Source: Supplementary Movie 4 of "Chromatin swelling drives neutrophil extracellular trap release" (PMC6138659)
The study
The authors isolate neutrophils from the blood of healthy donors, trigger NETosis (the process by which neutrophils release their DNA as NETs), and follow single cells with live fluorescence microscopy and atomic force microscopy to study the physical side of the process.

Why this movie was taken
It is a single example cell (example cell 1) cropped from the wider field of Supplementary Movie 3, part of the basic description of chromatin over time. The cell was stimulated with PMA (phorbol-myristate acetate, 100 nM), a chemical used to induce NET formation. Chromatin is stained with Hoechst 33342 and shown in greyscale; the cell membrane is not labelled, so the cell outline is not directly marked. Conventional wide-field fluorescence, one panel, 2D projected view, one frame per minute. The printed clock (h:min:s) runs from 00:02:00 to 03:30:00; its zero is presumably PMA addition, but this is not stated for this movie. Scale bar 10 µm.

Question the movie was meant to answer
Do the shape, area and brightness of the chromatin of a single neutrophil change after PMA, and if so how and when?

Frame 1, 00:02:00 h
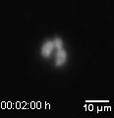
A human neutrophil packs its genome into a segmented nucleus, several lobes of dense heterochromatin joined by thin bridges and held in shape by a lamina low in A-type lamins. That flexible form is thought to help the cell squeeze through tissue. Around it lie granules carrying neutrophil elastase and myeloperoxidase, a cytoskeleton, and the plasma membrane, none of them labelled here. PMA bypasses surface receptors and activates protein kinase C directly. From other work, this drives the NADPH oxidase to make reactive oxygen species; granule enzymes then reach the nucleus, histones are cleaved or modified, and chromatin decondenses until the envelope and finally the plasma membrane give way and DNA is expelled as a NET. The experiment asks when and how the chromatin of one cell departs from its packed state.

At this point the nucleus still looks like that of a resting neutrophil: Hoechst marks about three lobes, one separate and two more closely joined, bent into a horseshoe roughly 11–12 µm across. The DNA stays within the lobes, and the dark cleft between them is presumably cytoplasm. Signalling downstream of PMA may already have begun, but Hoechst would not report it, and the chromatin shows no sign of decondensing yet.

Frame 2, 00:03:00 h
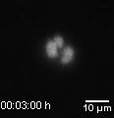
The neutrophil is rearranging its nuclear lobes within a single minute, while the chromatin inside them stays packed. The lobe that stood apart now lies against the small middle lobe, and the lobe that adjoined the middle one has moved about 2–3 µm away, leaving a dim gap. Each lobe keeps roughly its earlier size, brightness and definition, so the nucleus is changing its arrangement without its DNA visibly swelling.

A live, adhering neutrophil probably does this through its actin-myosin cortex and microtubules, which push and pull on a soft nucleus as the cell spreads or crawls. PMA may be adding to that activity through protein kinase C, but resting cells also shuffle their lobes. Rotation of the nucleus could look similar in a 2D projection. The lobe pairing I described earlier was therefore a momentary arrangement. Thin chromatin bridges presumably still link the lobes, though none is resolved across the gap.

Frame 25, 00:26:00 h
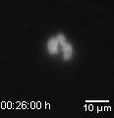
The neutrophil keeps shuffling its lobes for a few more minutes, then settles them into one horseshoe, while its chromatin stays packed. The lobe that had moved away is already back beside the small middle lobe at 4 min, but the two part slightly again at 5 and 7 min before joining for good by about 10 min. From 11 min Hoechst signal runs continuously through all three, supporting the idea that chromatin bridges linked them throughout, although overlap in projection could also close the gap. From then to 26 min the arrangement barely changes.

The quieter nucleus probably means the cytoskeleton is moving it less. In other work PMA makes neutrophils adhere firmly through integrins and stop crawling, which would fit, but without a membrane or actin label this is a guess.

The nucleus still spans roughly 11–12 µm, and the cleft and lobe outlines persist, so there is no clear swelling. The oxidant and protease steps may be under way, but any effect on the chromatin is not yet visible: this is a lag phase.

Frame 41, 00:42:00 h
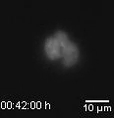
The neutrophil's lag phase has ended and its chromatin is decondensing. The lobes stay packed until about 37 min; by 39 min the narrower outer lobe has begun to widen and dim while the other outer lobe is still compact, and by 42 min all three are swollen. The nucleus now spans about 15–16 µm and covers roughly 1.7 times its earlier area, with the cleft narrowed as the lobes expand into it. Hoechst dims as this happens while its sum over the nucleus hardly changes, as expected if the same DNA is spread more thinly. Bleaching would not enlarge the lobes, and defocus fits poorly with the still-resolved cleft and small bright spots.

Such a rapid change after a long delay suggests a threshold: probably enough histones have been cleaved or modified that the DNA, no longer neutralised and tied down, swells by itself. The lobes may differ in how soon enzymes reach them. The lobed outline persists, so some confinement probably remains, but Hoechst cannot show whether the envelope is intact.

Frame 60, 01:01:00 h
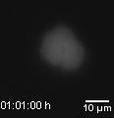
The neutrophil's chromatin keeps expanding and is merging from separate lobes into one nearly uniform mass. Swelling is fastest until about 46 min, then slows sharply, with little further growth after 55 min. The chromatin now spans about 19 µm, up from 15–16 µm, and Hoechst is dimmer still as the DNA spreads. The bright spots are gone by 45 min, suggesting that the last dense heterochromatin has loosened, though blur from a thicker cell could hide some texture. The cleft has filled to a faint seam, leaving a shallow notch at its mouth.

Lobes this closely merged suggest that the envelope between them has failed and chromatin is entering the cytoplasm, but swollen lobes pressed together or overlapping could look similar. The slowdown probably means that chromatin is meeting resistance from the cytoplasm, cortex and plasma membrane, or that its swelling pressure is falling as it dilutes. The mass remains compact, with no DNA visibly escaping, so this is still decondensation rather than NET release.

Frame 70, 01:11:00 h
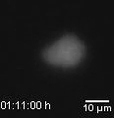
The neutrophil's chromatin has stopped spreading and is being drawn in as a single body. Little changes until 64 min; by 66 min the seam and notch are gone, and by 68–69 min one flank has pulled in, leaving two blunt corners, one of which then withdraws. The mass narrows from about 20 to 16 µm along one axis, its projected area falls by roughly a quarter, and Hoechst brightens, most strongly near the centre.

The likeliest cause is that the cell is rounding up as it loses adhesions or its cortex contracts, piling the same loosened chromatin into a thicker layer. The straight flank between corners resembles a cell edge under tension between remaining attachments, suggesting that chromatin now fills much of the cell. True recompaction is possible, but no dense lobes return. Moving as one mass strengthens the case for envelope failure without proving it. No DNA visibly escapes, so the plasma membrane probably still holds.

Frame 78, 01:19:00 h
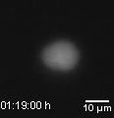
The neutrophil is completing its rounding: the chromatin goes from a cornered wedge to a nearly smooth, slightly oval body in about 8 min. One corner withdraws by 72 min, the shape then holds until about 76 min, and by 78–79 min the flank opposite the remaining corner pulls in. That corner's tip stays nearly in place while chromatin broadens behind it, so the centre of the mass shifts by about 3 µm, partly toward that corner and partly away from the one that withdrew, as if drawn to a last attachment.

The mass shortens from roughly 18 to 16 µm while its width stays near 13 µm, its projected area falls by about a tenth, and Hoechst brightens across it without lobes or dense spots returning. This favours a thicker layer of loosened chromatin over recompaction, though a side view would be needed to prove it. Cortical tension acting on a cell with few adhesions left would probably produce this shape. In other work, neutrophils round up before NET release. The smooth margin, with no visible escaping DNA, suggests that the plasma membrane still confines the chromatin.

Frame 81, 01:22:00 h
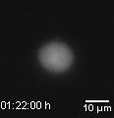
The neutrophil has all but finished rounding up, and its chromatin is now a nearly circular body about 15 × 13.5 µm across. Most of the change comes between 80 and 81 min, when the flank opposite the last corner pulls in by roughly 2 µm; by 82 min the corner itself has blunted into the curve. Hoechst brightens slightly, again as expected if the same loosened chromatin is stacked a little thicker.

The body also shifts about 2 µm further toward the former corner, and the margin there now moves outward by 1–1.5 µm instead of staying put. Simple recoil onto a fixed attachment would not push that side outward, so the cell has probably lost enough grip to roll or slide around a remaining contact, though drift of a loosely held cell could look the same. Cortical and membrane tension probably sets the round form, perhaps with pressure from the swollen chromatin. The chromatin stays contained, so NET release has not begun.

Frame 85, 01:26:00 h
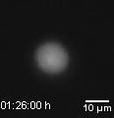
The neutrophil has reached its rounded state and is now mostly holding it. Its chromatin goes from about 15 × 13.5 to 14.3 × 13.6 µm, almost a circle, with the slight narrowing spread over four minutes instead of coming in an abrupt retraction. Hoechst stays about as bright and still peaks near the centre, as expected of a thick, dome-like or spherical body of loosened DNA, so there is no sign of further swelling or recompaction.

The whole body also drifts about 1.7 µm sideways, at a fairly steady pace, with both margins moving the same way. The neighbouring cells in the wider field stay put over these minutes, so this is not stage drift: the cell itself is loosely held and rolls or slides.

Cortical and membrane tension is probably balancing the outward push of the chromatin. The faint halo was already there and does not grow, so it is probably out-of-focus light. No DNA is visibly escaping, so the containing membrane is probably still intact.

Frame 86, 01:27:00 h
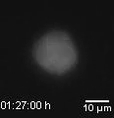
The neutrophil has abruptly lost its confinement, and the chromatin has burst outward, probably marking plasma membrane rupture and the start of NET release. Within one minute the body grows from about 14 to 18–19 µm across, enlarging its projected area by about two thirds, after four minutes of near-constancy. Hoechst dims by about a third at the centre and its central peak flattens, as expected if DNA now spreads more thinly and widely. The dimming is smaller than the gain in area, however, so the summed signal is already about a quarter higher, probably because dye is starting to reach more of the DNA.

The expansion is lopsided: two adjoining flanks advance about 4–5 µm while the opposite ones move 1 µm or less. Defocus would blur all sides similarly, so a local failure of the cortex and membrane fits better, with swollen chromatin pushing out through the weakest side. A membrane-labelled neutrophil from the same study releases its DNA through such a local gap. The stored swelling pressure probably drives this, since it is faster than the earlier decondensation.

The membrane is unlabelled, so rupture is inferred; sudden cell flattening or a large bleb filled with chromatin could look similar. The chromatin remains one cohesive mass without strands.

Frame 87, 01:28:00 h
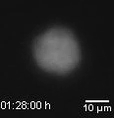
The neutrophil's chromatin is still expanding after the apparent rupture, but much more slowly: it grows by about 1.5 µm, to roughly 20–21 µm across. Two adjoining margins advance roughly 1–1.5 µm while the opposite ones hardly move, so the release remains lopsided, perhaps because the chromatin is still tethered or confined on the stationary side. The slowdown would fit a swollen polymer gel that spent most of its stored pressure in the first burst, though a remaining shell of cortex could also be slowing it.

Hoechst brightens by roughly a third across the mass even as the mass grows, which thinning alone cannot explain: the summed signal is now nearly twice what it was two minutes earlier. Neighbouring cells in the wider field keep a steady brightness across the same minutes, so the illumination did not change. Most neighbours show a similar gain when they burst, each at its own time, so this belongs to release itself. Probably more dye is reaching and binding the opened DNA once the barrier is gone, though free Hoechst in the medium is an assumption and a local change in focus could contribute. No dense lobes return, so recompaction is unlikely, and the DNA stays cohesive, without visible strands.

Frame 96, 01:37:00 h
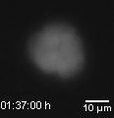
After the burst, the neutrophil's chromatin is creeping outward instead of surging. It grows gradually from about 20–21 to 24 µm across in nine minutes, a projected area roughly a third larger. Hoechst falls steadily by about a fifth to a quarter. Its sum over the cloud stays nearly constant, so thinning of a similar amount of DNA now explains most of the dimming, and the gain in signal at release is essentially over.

The slow spread probably reflects an entangled DNA-protein gel taking up fluid and relaxing after its stored pressure was largely released. Expansion remains uneven: most margins move out by 1–2 µm, but one stretch moves less than 1 µm. Beside it, a blunt bulge and shallow notch appear by 90 min and persist, perhaps where chromatin pushes past a remnant of cortex or membrane, or an attachment to the substrate. Other margins grow fainter and more diffuse, consistent with a thinner edge. The DNA still forms one coherent cloud, without resolved strands.

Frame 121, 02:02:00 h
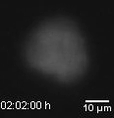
The neutrophil's released chromatin keeps spreading, still more slowly, and is becoming thinner and more diffuse. Over 25 min it grows from about 24 to 27 µm across, with a projected area roughly a quarter larger and no second burst. Hoechst falls gradually by about a quarter, so dilution of a similar amount of DNA can again explain most of the dimming, though bleaching, dye loss or slow DNA loss could contribute.

With little stored pressure left, an entangled DNA-protein network probably expands by taking up fluid and relaxing, so each further micrometre takes longer. Most margins advance by about 1–2 µm and fade more softly into the surroundings, but the stretch beside the notch moves less than 1 µm. As chromatin passes it on both sides, the notch opens into a broad, shallow indentation. This supports a local tether or remnant of the cell shell, although neither is labelled. The DNA remains one cohesive cloud, without resolved strands.

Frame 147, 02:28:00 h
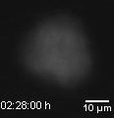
The neutrophil's released chromatin is still loosening, but the expansion is now very slow: over 26 min it grows gradually from about 27 to 29–30 µm across, with no new burst. Hoechst falls by about 15–20%, close to what thinning over the roughly 15–20% larger projected area would give, so there is no clear sign of large-scale DNA loss, although bleaching or dye loss could be mixed in.

Most margins creep out by 1 µm or so and fade more gently into the surroundings, as expected of a DNA-protein gel taking up fluid and thinning at its edge. The brighter edge of the indentation barely moves, but a faint haze of Hoechst signal now reaches beyond it. Whatever holds the chromatin there is therefore probably a partial restraint, perhaps a tether near the substrate with dilute DNA spreading over or around it, though out-of-focus light could add to the haze. The cloud's persistent overall shape suggests that the network remains entangled and anchored, still without resolved strands.

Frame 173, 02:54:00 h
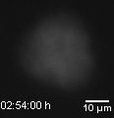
The neutrophil's released chromatin is still relaxing, and the stretch that had been held back is now starting to give way. Over 26 min the cloud widens only slightly, by 1–1.5 µm to about 31 µm, with most margins advancing 1 µm or less. The edge of the indentation moves out by roughly 1–1.5 µm, gradually rather than in a snap, so the hollow becomes shallower and its border softer.

The restraint has probably loosened or stretched, perhaps as a remnant of the cell shell weakens or proteases cut a tether. DNA spreading over a fixed anchor, helped by out-of-focus light, could look similar. The earlier haze beyond this edge may have been the first sign of the filling.

Hoechst falls evenly by about 13–15%, a little more than the roughly 10% larger area would explain, so bleaching, dye loss, thin DNA too faint to see or slow DNA loss may contribute. The network remains one cohesive cloud, as expected of an entangled gel nearing the end of its swelling.

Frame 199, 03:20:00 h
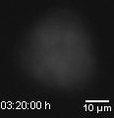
The neutrophil's released chromatin has almost stopped spreading and now mainly evens out. Over 26 min the cloud widens by only about 0.5–1 µm, to some 31–32 µm across, with most margins moving 1 µm or less and fading too softly to place more exactly. The former indentation gradually fills by another 1 µm or so and is now barely visible, so the outline is close to a smooth oval. This supports a restraint that keeps loosening or is covered by spreading DNA, and the images still cannot separate the two.

Hoechst falls by roughly 13–15% while the area grows by about 7%, so dilution accounts for only about half of the dimming. Cells in the wider field that have not released DNA do not dim over the same minutes, so fading light is not the cause. Released clouds elsewhere dim only slightly in total, so bleaching or dye loss from released DNA is probably a modest part, with slow DNA loss or DNA spreading below detection making up the rest. The entangled DNA-protein network is probably near its swelling equilibrium, with its cohesion and remaining anchors balancing the tendency to spread. It still shows no resolved strands or dispersal.

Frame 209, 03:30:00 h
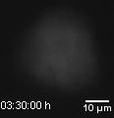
The neutrophil's released chromatin has visibly stopped expanding: over these last ten minutes the cloud stays near 31–32 µm across, and its soft margins only wobble by about 1 µm. Hoechst falls by perhaps 5–10% with no matching growth. Unreleased cells in the wider field hold their brightness, so the light is not fading; dye leaving or bleaching on the released DNA is possible, as is slow loss of DNA or thinning at the edge below detection, and Hoechst cannot separate these. The DNA-protein network is probably close to its swelling equilibrium, and it remains one cohesive cloud without resolved strands.

Across the movie, this cell's chromatin stayed packed until about 37 min, then decondensed and merged by about an hour. It contracted into a round body by 82–86 min, burst outward between 86 and 87 min, and then relaxed over two hours. The long lag suggests biochemical preparation, while the sudden burst suggests stored swelling pressure overcoming the cell's confinement. Both remain inferences, since neither enzymes nor membrane are labelled.

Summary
A neutrophil keeps its genome tightly packed in lobes held in by a nuclear envelope, cytoskeleton and plasma membrane. In other work, PMA drives oxidants and granule enzymes to loosen this chromatin until it escapes as a NET. Here the lobes moved around early but stayed packed until about 37 min. They then swelled, one slightly before another, and merged by about 61 min into a dim mass some 19 µm across. Between 64 and 86 min that mass was drawn into a brighter, round body of about 14 µm, probably because the cell rounded up around chromatin that was already loose. Between 86 and 87 min the chromatin burst out to about 18–19 µm, mainly on one side, probably through a ruptured cortex and membrane. It then spread ever more slowly, to about 27 µm by 122 min and 31–32 µm by 200 min, where it stopped. This fits an entangled gel nearing swelling equilibrium. Enzymes, envelope and membrane were unlabelled, so their roles are inferred.

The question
Yes: shape, area and brightness all change, in stages. To about 37 min the chromatin is lobed, small and bright (00:02). From 39 to 61 min it loses its lobes, spreads and dims (01:01). From 64 to 86 min it rounds, shrinks in area and brightens (01:26). At 87 min its area grows by about two thirds within a minute and it dims. It brightens at 88 min, then spreads and fades into a diffuse cloud (02:02, 03:30).

The movie answers clearly for shape and projected area in this cell, but only partly for brightness, because focus, thickness and dye access are mixed in. Changing illumination is not the reason, since neighbours in the wider field stay steady. One cell cannot show typical timing: most neighbours burst too, at times spread from about 41 to 200 min. Without an untreated control the changes cannot be tied to PMA.

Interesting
First, the burst was lopsided, and an indentation present from about 90 min filled only late. The shell may fail locally and leave a remnant or tether; a membrane-labelled cell of the same study does release DNA through a local gap while most of its membrane stays in place. In other work, PMA-treated neutrophils release chromatin either as a jet through one pore or as a cloud around the cell (PMC10418979). I am confident of the asymmetry but not its cause here; imaging membrane, actin and DNA together in 3D would test it.

Second, the summed Hoechst signal nearly doubled between 86 and 88 min, while the chromatin grew. Most neighbours show a similar gain at their own bursts, so it belongs to release. From 86 to 122 min, area rose roughly threefold while brightness only about halved. Dye probably reaches the opened DNA better after rupture. I am confident of the gain, less of the cause. Adding an impermeant DNA dye, with calibrated confocal stacks, would time membrane loss and measure total signal.

Third, the swollen chromatin shrank in area before release. Rounding may load the chromatin against the cortex, or may simply reflect lost adhesion. The shrinkage is clear, the mechanism a guess. Adding myosin or actin inhibitors only after decondensation, while imaging adhesion and cell height, would help separate these.

